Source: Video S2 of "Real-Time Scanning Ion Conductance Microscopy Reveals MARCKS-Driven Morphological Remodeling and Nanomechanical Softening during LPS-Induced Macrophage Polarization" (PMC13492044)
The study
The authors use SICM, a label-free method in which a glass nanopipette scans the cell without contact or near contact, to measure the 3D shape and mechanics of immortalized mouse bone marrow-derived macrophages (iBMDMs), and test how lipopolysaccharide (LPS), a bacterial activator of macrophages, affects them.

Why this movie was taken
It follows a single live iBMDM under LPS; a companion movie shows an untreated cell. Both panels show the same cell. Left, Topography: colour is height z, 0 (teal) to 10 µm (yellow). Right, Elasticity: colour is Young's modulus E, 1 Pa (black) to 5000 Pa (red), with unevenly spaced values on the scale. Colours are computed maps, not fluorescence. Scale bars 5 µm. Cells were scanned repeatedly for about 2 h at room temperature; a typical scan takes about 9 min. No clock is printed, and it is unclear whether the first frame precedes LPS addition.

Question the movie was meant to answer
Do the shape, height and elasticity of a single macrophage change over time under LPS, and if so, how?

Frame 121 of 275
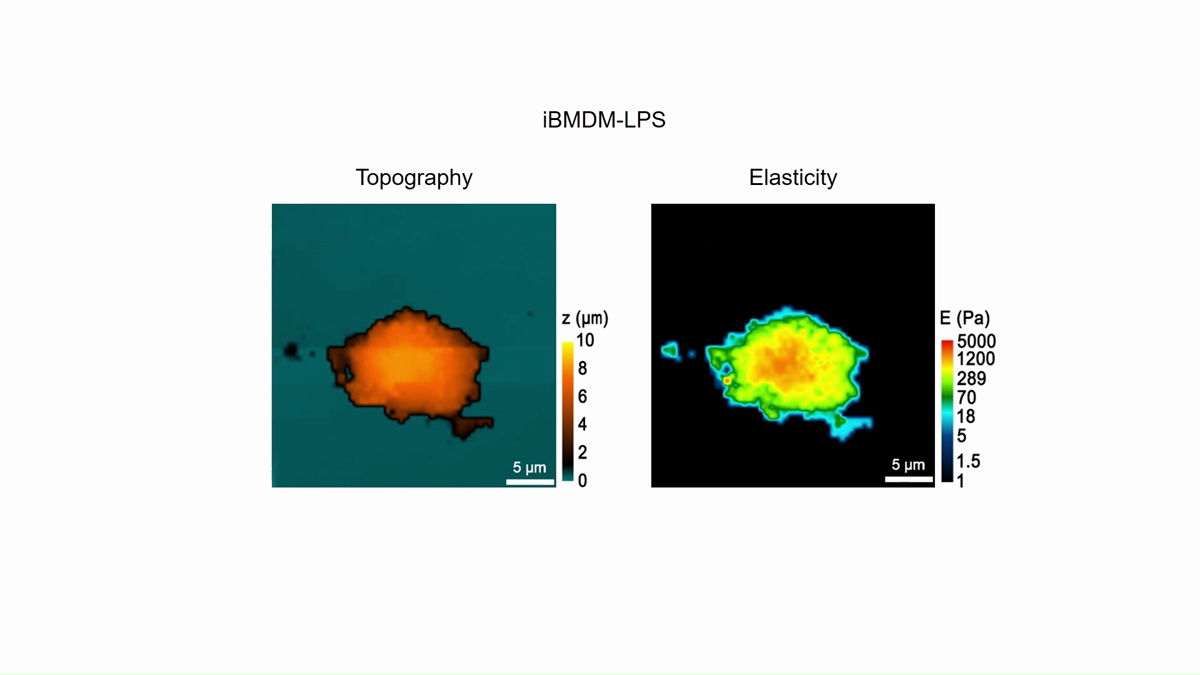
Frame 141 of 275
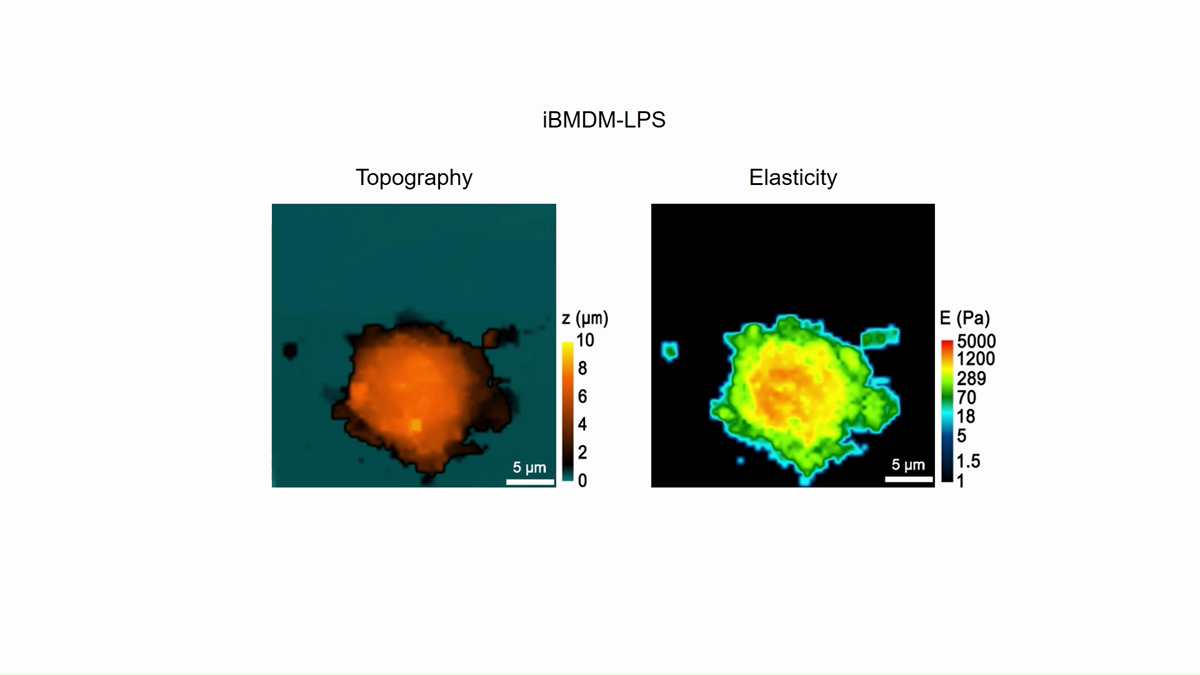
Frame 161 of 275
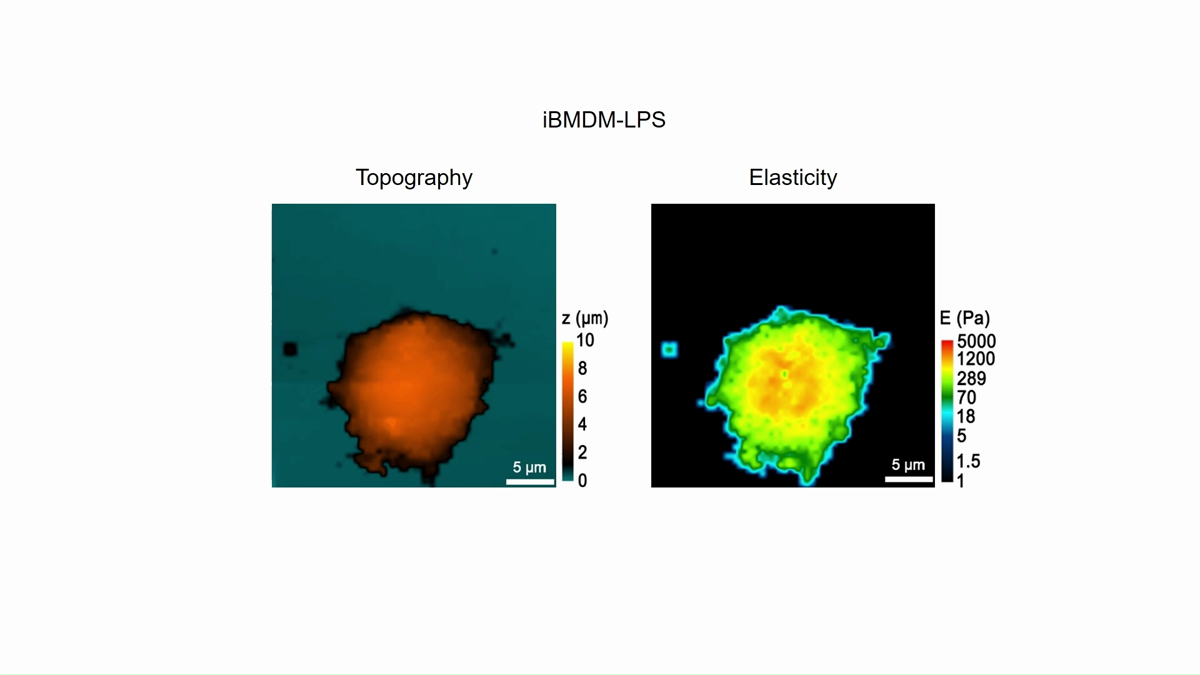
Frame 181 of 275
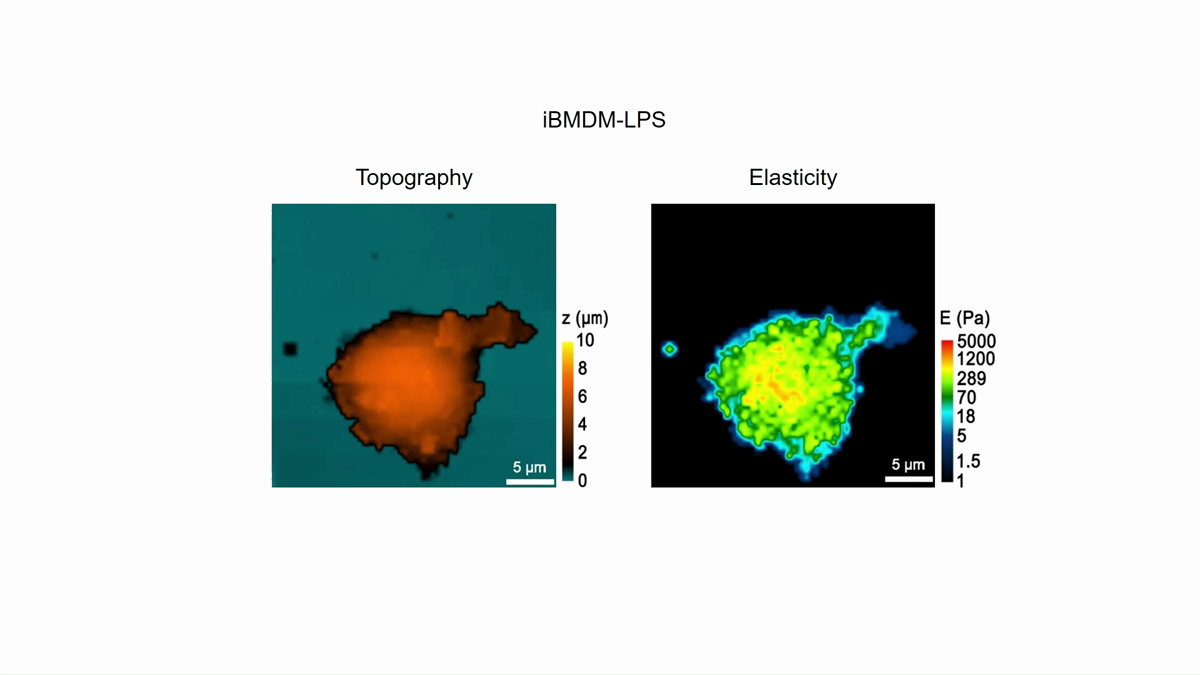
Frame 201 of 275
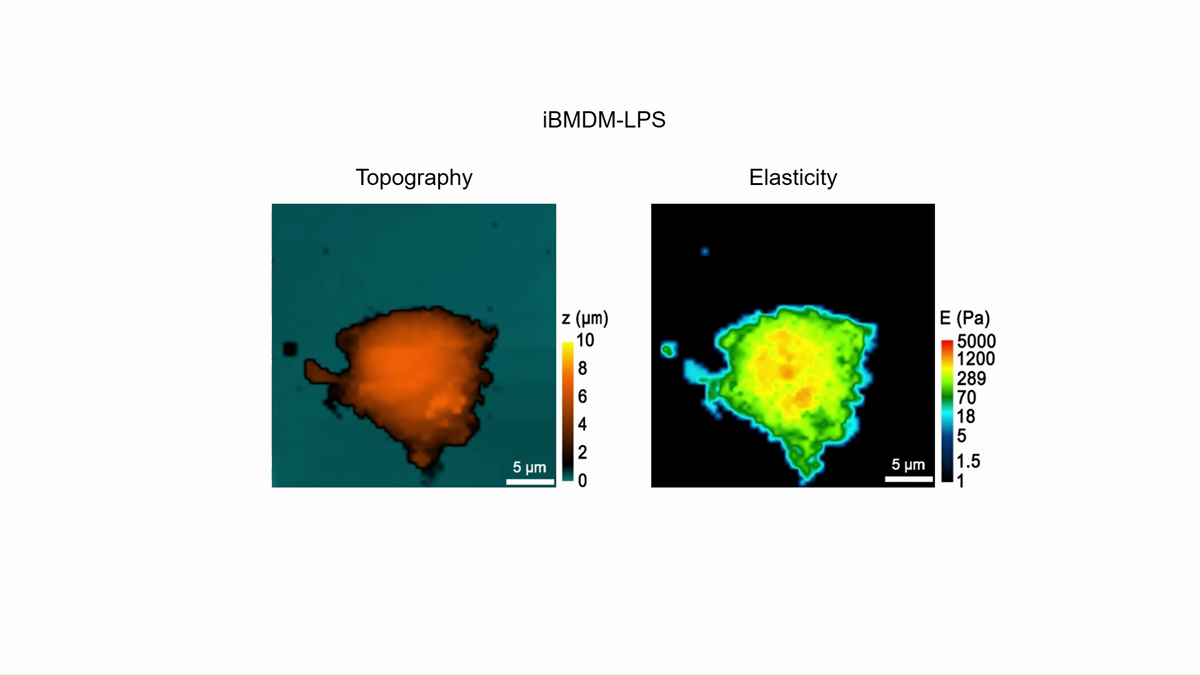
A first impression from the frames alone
Softening follows spreading instead of accompanying it. Seen: the core reads near 1 kPa while the footprint expands at 141 and 161, and falls only afterwards. The fall remains if only the smooth, low-speckle scans are compared: 1-41 are stiffest, 81-161 intermediate, and 201-226 lower. Known: thinning tends to raise an apparent modulus through substrate influence, so flattening alone is a poor explanation. Inference: two processes may run in sequence, first adhesion and protrusion, then loss of cortical tension or softening of the nucleus. LPS could drive either, but one cell and an uncertain addition time cannot show it.

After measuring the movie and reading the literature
Macrophage softening starts before spreading, not after
In the one LPS-treated macrophage filmed, about half of the loss of stiffness came before the cell spread, so the claimed order of spreading first and softening only afterwards is not supported.

First, what could not be tested: there is one LPS cell, no marked LPS addition, no reference gel and no label for cortex or nucleus. Nothing below extends beyond this cell.

The reader claimed that this macrophage first spreads and only then softens. The film is 14 still scans, and both maps convert back to height and modulus through their colour bars.

Spreading is a clear step. Between scans 7 and 8 (frames 121 and 141) the body widens from 125 to 166 µm², then 189, and its top falls from 8.1 to 6.6 µm by scan 9. Most thresholds place the step there; two height cuts place it later.

Softening starts earlier. Core modulus averages 1.53 kPa in scans 1-3 and 0.89 kPa in scans 4-7, while the cell stays round and nearly 9 µm tall. It is 0.91 kPa as the cell spreads and 0.58 kPa in scans 10-13. In 10 of 10 measures 50-71% of the fall precedes spreading. If stiffness had been flat until scan 9, so large an early fall would be unlikely (0.004 or less for all scans; 0.01-0.05 in smooth scans).

The reader was right about 1 kPa during spreading, the lower later values and the smooth-scan ranking; that ranking itself contains the early fall.

Evidence against a simple reading: with scan 14 kept, three core measures place the main step at scans 8-9. Two bouts of softening with a pause during spreading fit the core slightly better than one steady decline, so a second drop after spreading may be real. That late drop is weak in smooth scans (0.09-0.17), speckled scans read soft even in the control, and debris beside the cell also drops late, so drift is not excluded. Modulus also rises with local height, so shape and stiffness are not independent.

The untreated cell shows neither change. The paper reports concurrent, progressive softening and plots both over time in Fig. 1C-D, which I could not view. In Fig. S7B one of two PMA cells falls from 1218 to 818 Pa while still round; in the other, both changes are present by one hour. LPS softens isolated macrophage nuclei (PMC10570371), but the movie cannot say which structure softens.

Conclusion: the claimed order is not supported; softening began before spreading in this one cell. Cell-by-cell analysis of the repeats behind Fig. 1C-D would settle whether that is general.

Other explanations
1) Spread first, soften later (the claim). FOR: core 974, 909, 909 Pa in scans 7-9, then lower in 10-13; core change points above with scan 14 kept. AGAINST: the early fall; scan 12 back at 791 Pa; lag correlations of scan-to-scan changes alternate in sign (the largest, at lag +3, 0.74-0.83, is positive, not the negative sign the claim needs). About 10%.

2) Steady decline v two bouts (after scans 3 and 9) with a pause during spreading. Core: two bouts fit better than the line by 1.4-3.5 AICc; whole cell: equal, within 2 either way. A plateau as flat as scans 7-9 would arise under a steady line with probability 0.02-0.03 (core) or 0.09-0.22 (whole cell), but it was picked after viewing. So the claim's second half, a drop after spreading, may be right as a second bout; thinning could also mask continuing softening. Undecided, roughly even.

3) Probe drift or scan quality. FOR: speckle goes with low E in the control (rho -0.66, p=0.01); low scans 4, 6, 10, 13, 14 are the speckled ones; debris beside the cell falls from 29 Pa (scan 7) to 12 Pa (scan 13). AGAINST: smooth scans still decline; debris reads 15, 31, 38, 29 Pa in scans 4-7, not falling. Debris is tiny and edge-dominated. No gel or bead reference exists, so drift cannot be excluded, above all for the late fall. About 20% for most of the trend.

4) Flattening alone. AGAINST: E falls at constant height before (near 8.7 µm) and after (near 6.9 µm) flattening. FOR some shape effect: E rises steeply with local height in all maps where height bins could be compared (scan 14 could not); at 6-7 µm scans 8-9 read 688 and 791 Pa against 163-522 Pa in scans 1-7, i.e. higher, against a simple uniform softening, though that height has moved from steep rim to top. About 5% as sole cause.

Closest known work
Nearest: PMC13492044 (source, opened): same cell; reports progressive softening concurrent with spreading. Left as new: only that softening in this cell starts before the spreading step.

PMC10570371 (opened): LPS shrinks and softens isolated macrophage nuclei through SUN1/2 loss; SUN1/2-deficient macrophages have lower membrane stiffness. Same direction; not a live time series against spreading in the passages read.

PMC10887070 (opened in part): SICM height and modulus of THP-1 and EA.hy926 with LDL; stiffening, end-point only.

PMC7961864, PMC2777839 (abstracts only): SICM shape dynamics. Ten keyword searches returned results; none gave a paper ordering softening and spreading in macrophages. The search is limited, so absence is weak evidence.

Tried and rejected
Needed and not possible: replicate LPS cells, a marked LPS time, a reference gel, raw modulus data, actin or nuclear labels.

Run and uninformative: lag correlation (levels share a trend; differences alternate in sign, n 8-12); debris as stiffness reference; E at matched height (rim slope confounds).

Single steady decline as the preferred model: withdrawn after the two-bout model did as well or better.

Scan 14 was set aside in the main comparisons because height and apparent volume halve (435 against 742-1057 µm³), which suggests an offset; keeping it moves three core change points later. Pa values are colour-bar readings in steps of about 7-15%.

